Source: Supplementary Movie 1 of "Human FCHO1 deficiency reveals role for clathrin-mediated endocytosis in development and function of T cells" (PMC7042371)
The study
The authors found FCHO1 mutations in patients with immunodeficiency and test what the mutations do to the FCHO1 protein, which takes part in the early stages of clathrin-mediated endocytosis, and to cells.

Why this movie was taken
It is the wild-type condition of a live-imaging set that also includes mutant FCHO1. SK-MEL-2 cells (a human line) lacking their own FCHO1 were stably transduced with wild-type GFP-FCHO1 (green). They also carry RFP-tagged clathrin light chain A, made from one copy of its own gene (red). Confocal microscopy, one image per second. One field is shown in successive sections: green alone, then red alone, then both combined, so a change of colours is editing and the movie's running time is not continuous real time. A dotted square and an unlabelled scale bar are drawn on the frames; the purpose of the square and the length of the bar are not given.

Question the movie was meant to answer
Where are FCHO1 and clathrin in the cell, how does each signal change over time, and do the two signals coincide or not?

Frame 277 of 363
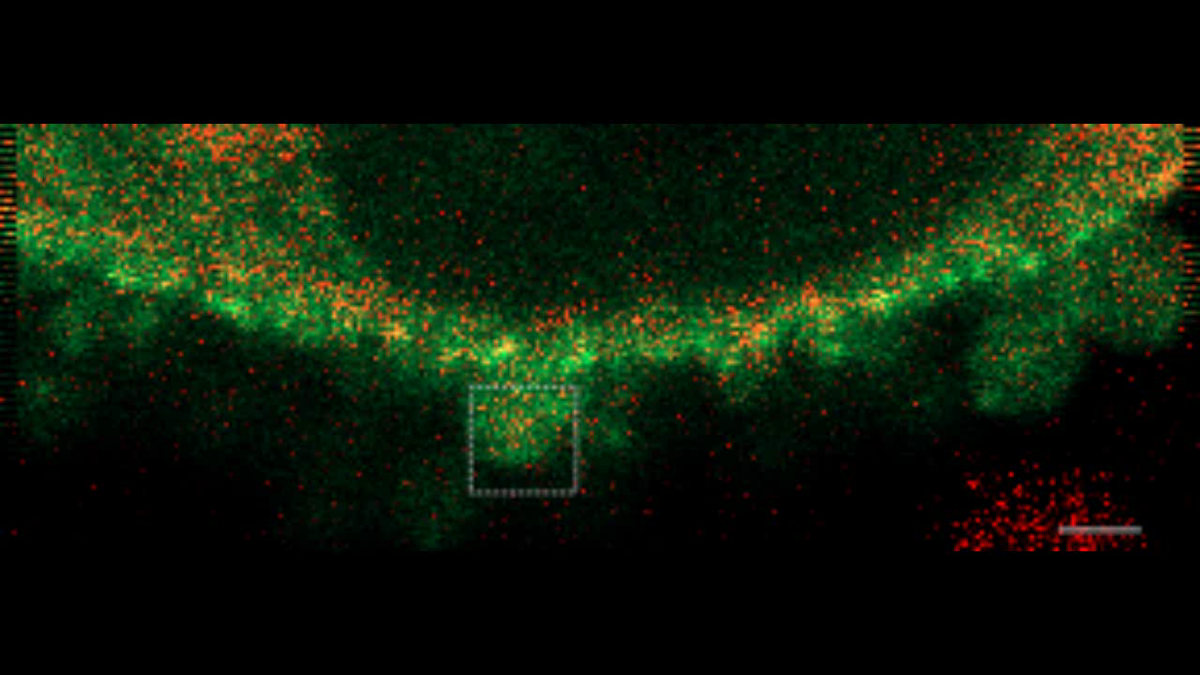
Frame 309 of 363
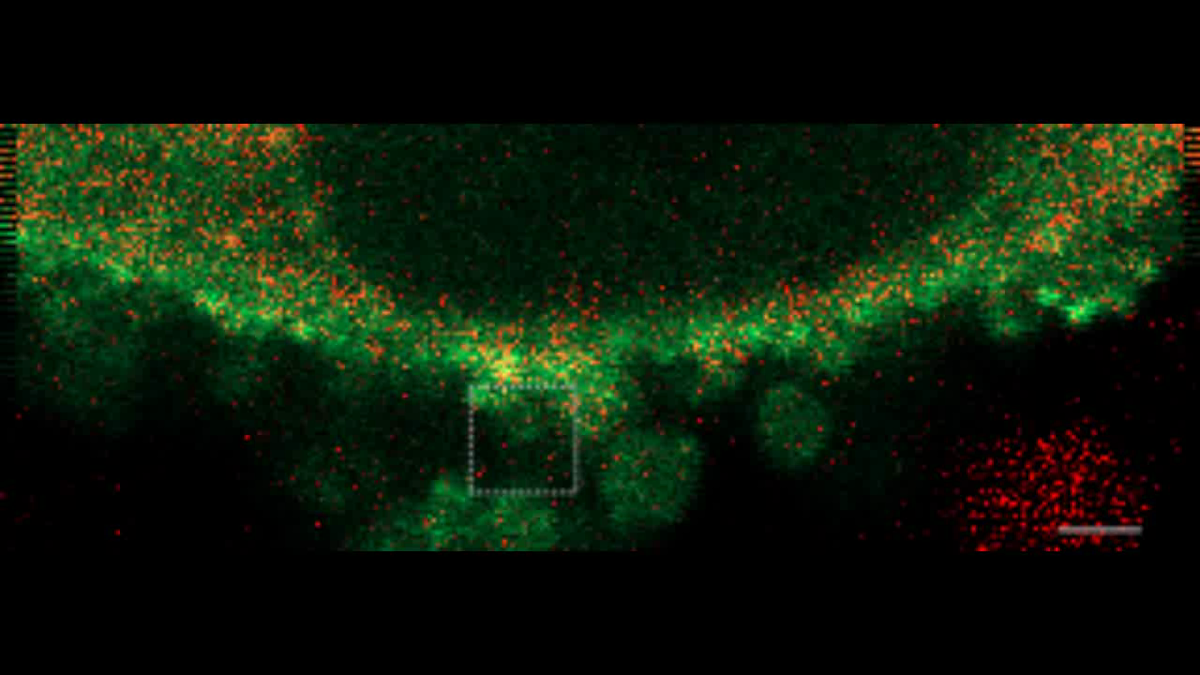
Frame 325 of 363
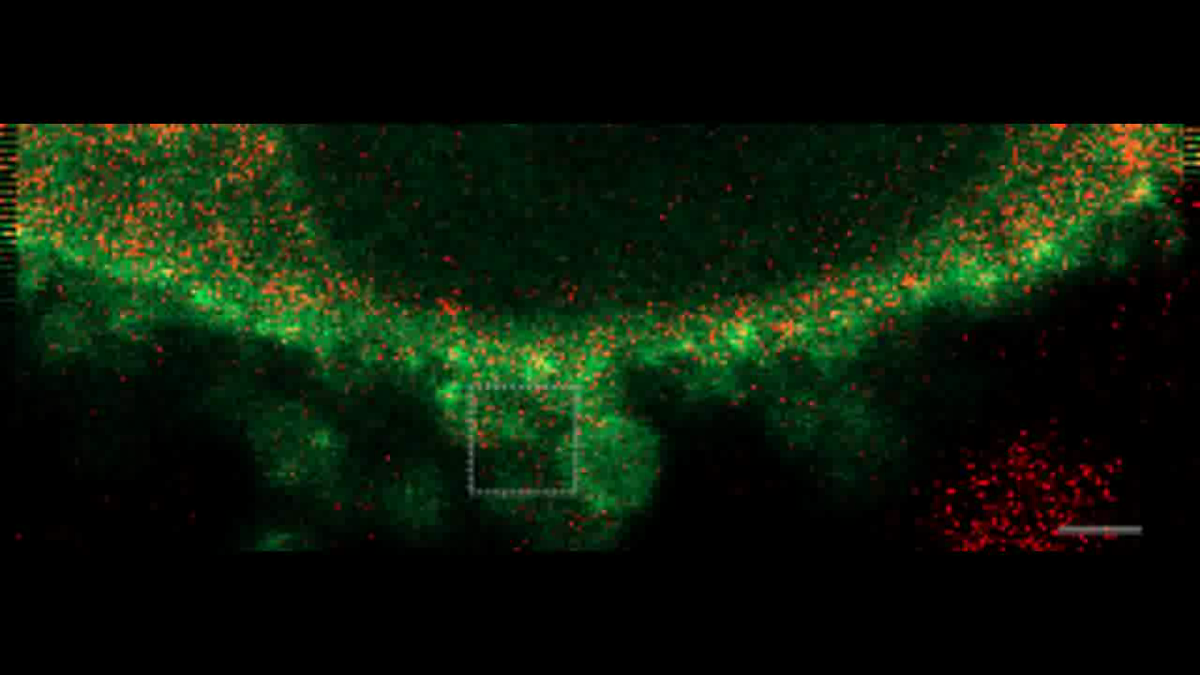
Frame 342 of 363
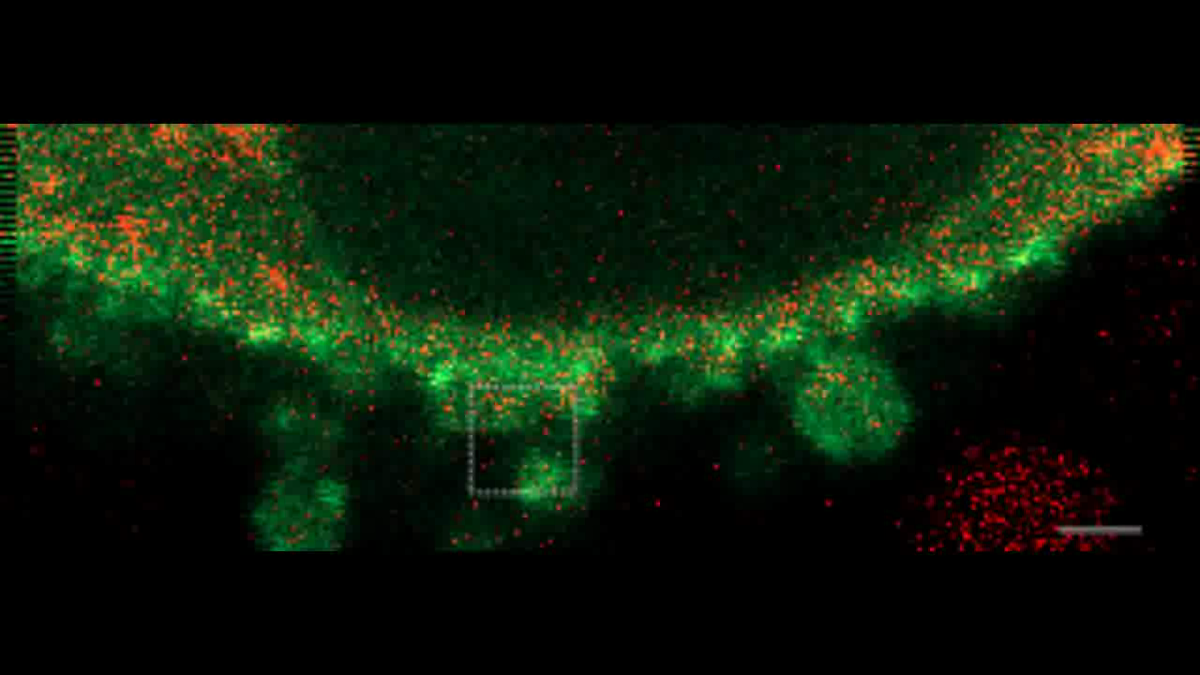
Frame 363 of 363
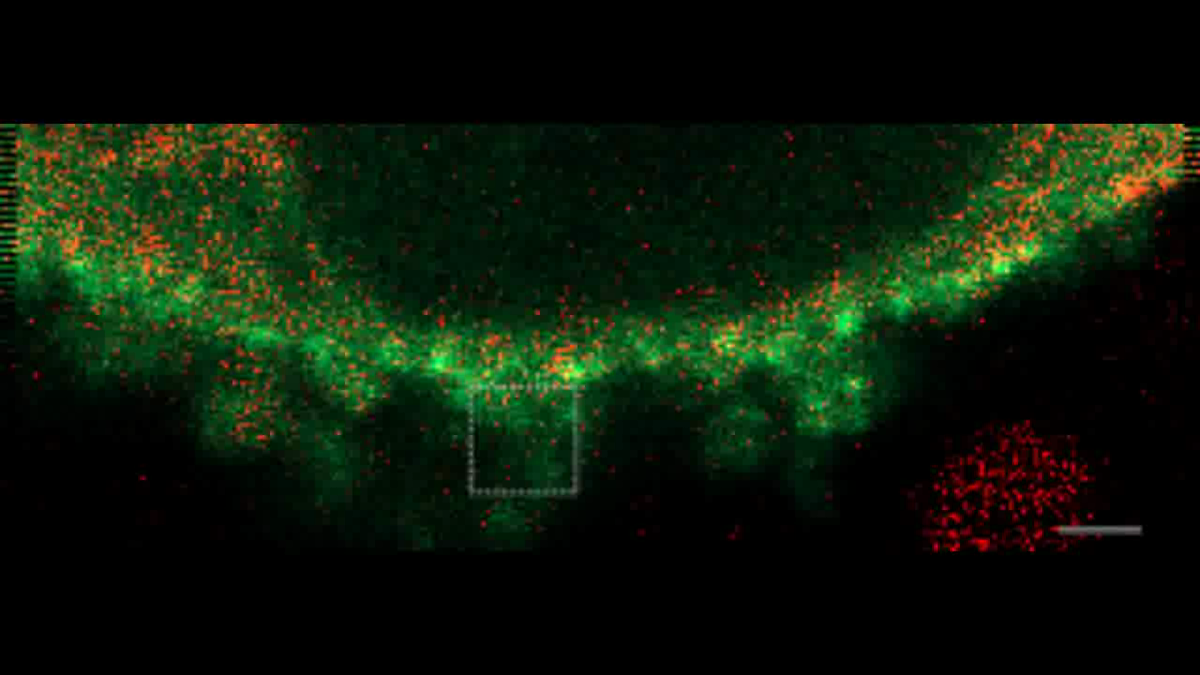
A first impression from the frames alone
Possible slow FCHO1-to-clathrin handover at one edge site. The frames show a compact FCHO1 cluster on this edge at frames 71-87, and in the combined section it carries some clathrin by frames 321-331. FCHO1 there then becomes less distinct. Clathrin becomes a dense clump at about the same place by frames 238-242 and 363, where it is conspicuously clathrin-rich and FCHO1-poor. FCHO1 first, then both, then mainly clathrin is the order expected from other work, and the notes say no full sequence was seen. The clathrin rise runs against bleaching. It is inference that this is one site: the edge moves as the blebs retract, thick cytoplasm lies just behind it, and the period of about 40-50 s could cover several coats or a focal shift.

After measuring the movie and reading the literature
Clathrin gathers after an FCHO1 cluster moves on
At one place on the cell edge a clathrin patch gathers about 20 seconds after an FCHO1 cluster passed through, but the cluster had moved on and the broad patch was traced coming from elsewhere, so this one event does not support a handover at a single site.

One site in one wild-type cell was proposed to pass from FCHO1 to clathrin over 40-50 s. That order is established for coated pits: FCHO2 peaks about 10 s before clathrin, and FCHo1/2 decline before clathrin at scission. The tests that would settle it here, an AP-2 marker, TIRF or a z-stack, cannot be run on this file.

The three colour sections show the same 121 time points, so the channels can be compared second by second. Much of the observation is real. A compact FCHO1 cluster appears around frame 71, and a dense clathrin clump lies on the edge at frame 242. In fixed image coordinates the places agree: the cluster was at (1132,185) at k100 and the clump at (1130,185) at k120. Midway, FCHO1 at the cluster dipped and clathrin there rose. These points favour the reader.

The handover does not survive tracking. The cluster moves on, recovers its FCHO1 (1.57 times cytoplasm) and loses its clathrin again (1.66 to 1.26), while the clump gathers about 30 pixels behind it. Twelve tracker settings give the same path forward and backward, though one quick step near the end leaves room for fusion or a switch of cluster. The temporary clathrin rise was not local, because neighbouring patches were as red or redder. This meets the reader's own refutation: the cluster moves away from where clathrin later gathers.

The clump can be followed from k97, coming along the edge from the upper right. It is nearly twice the cluster's width, and deeper layers of that stretch were clathrin-rich before the edge layer. One other clathrin condensation in this cell, far from the edge, had no FCHO1 enrichment, and one of the two mutant movies shows clathrin clumps without FCHO1. An internal clathrin structure or clathrin-rich cytoplasm moving into the section is the best reading, about 80% likely; its identity and what moves it are untested.

Some measurements lean the other way. A second cluster at the field border loses FCHO1 while clathrin stays, but both rise together first. Over 85 FCHO1 tracks, clathrin was slightly higher after the FCHO1 peak than before it, and 5 looked handover-like against none reversed. Green rose in the same comparison and the tracks overlap, so this bears on the known general order and not on this site.

Figures 2 and 3 and the passages read do not show this event; the averaged curves rise and fall together. A referee said the movies do not permit interpretation. Nothing new remains.

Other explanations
1. Handover at A, as proposed: about 5%. For: same fixed place, right order, dip in FCHO1 with rise in clathrin at k76-104. Against: A recovers FCHO1 and loses clathrin again, neighbours are as red or redder, peaks never closer than 24 px. At A's birthplace clathrin was bright (138, 128) at k48-59, before A, and fell as green rose; that is a fixed point on a moving edge, so it is weak evidence.
2. Handover at a second cluster, B, at the image margin: about 8%. For: green 1.12 to 1.61 times cytoplasm by k97, then about 1.2; red 1.76 to 2.47-2.61, then stays 2.3-2.5. Against: both rise together; track held at the crop limit by the field border; background already clathrin-rich.
3. Clathrin rising in the cytoplasm behind the edge: a contributor. Neighbouring body red goes 38 to 63 from k56 to k119, and the whole upper-far region 1.40 to 1.66 times cytoplasm from k72 on.
4. Tilt or focus change in a single confocal plane: cannot be excluded.
5. Splice, repeated frames, saturation: excluded.

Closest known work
Nearest: PMC9054013 (passages opened): FCHO2 precedes AP2 and clathrin and peaks about 10 s earlier, in TIRF. Same: the order proposed. Differs: small basal pits, FCHO2, many events; here 1 broad moving clump in a confocal section and the order fails on tracking. Nothing is left as new.
PMC3062526 (passages opened): FCHo1 and FCHo2 fall before scission, earlier than clathrin.
PMC4215538 (passages opened): FCHO1/2 arrive with or before AP-2; coats still form without them.
PMC6733968 (not opened, abstract): clathrin on TGN/endosome structures, a possible identity for an internal clump.

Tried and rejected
Event average of 85 FCHO1 tracks in this one cell, 61 s each. It detects coupling: red is above local background at the FCHO1 peak in 78 of 85. Red at +6 to +21 s minus red at -21 to -6 s is +2.3 (sem 1.0), positive in 55 of 85. Five of 85 look handover-like, 0 reversed. This leans towards FCHO1 first, but green also rises in the same comparison (+4.4), blebs are included, and overlapping tracks are not independent, so it neither proves nor excludes a general lead; 5 of 85 was not compared with chance.
Lagged edge correlation peaks at zero lag in all 3 overlapping selections of edge (0.63, 0.68, 0.62; limits 0.14, 0.20, 0.10). x 650-950 is skewed to FCHO1 earlier (0.49 at +20 s, 0.23 at -20 s), the whole edge slightly (0.34, 0.29), x 60-400 not (0.27, 0.30). Shared edge geometry limits all of these.
Edge baseline follows the far bleb at k30-70; those values ignored. Size of B unusable (field border). No micrometres given, scale bar unlabelled.

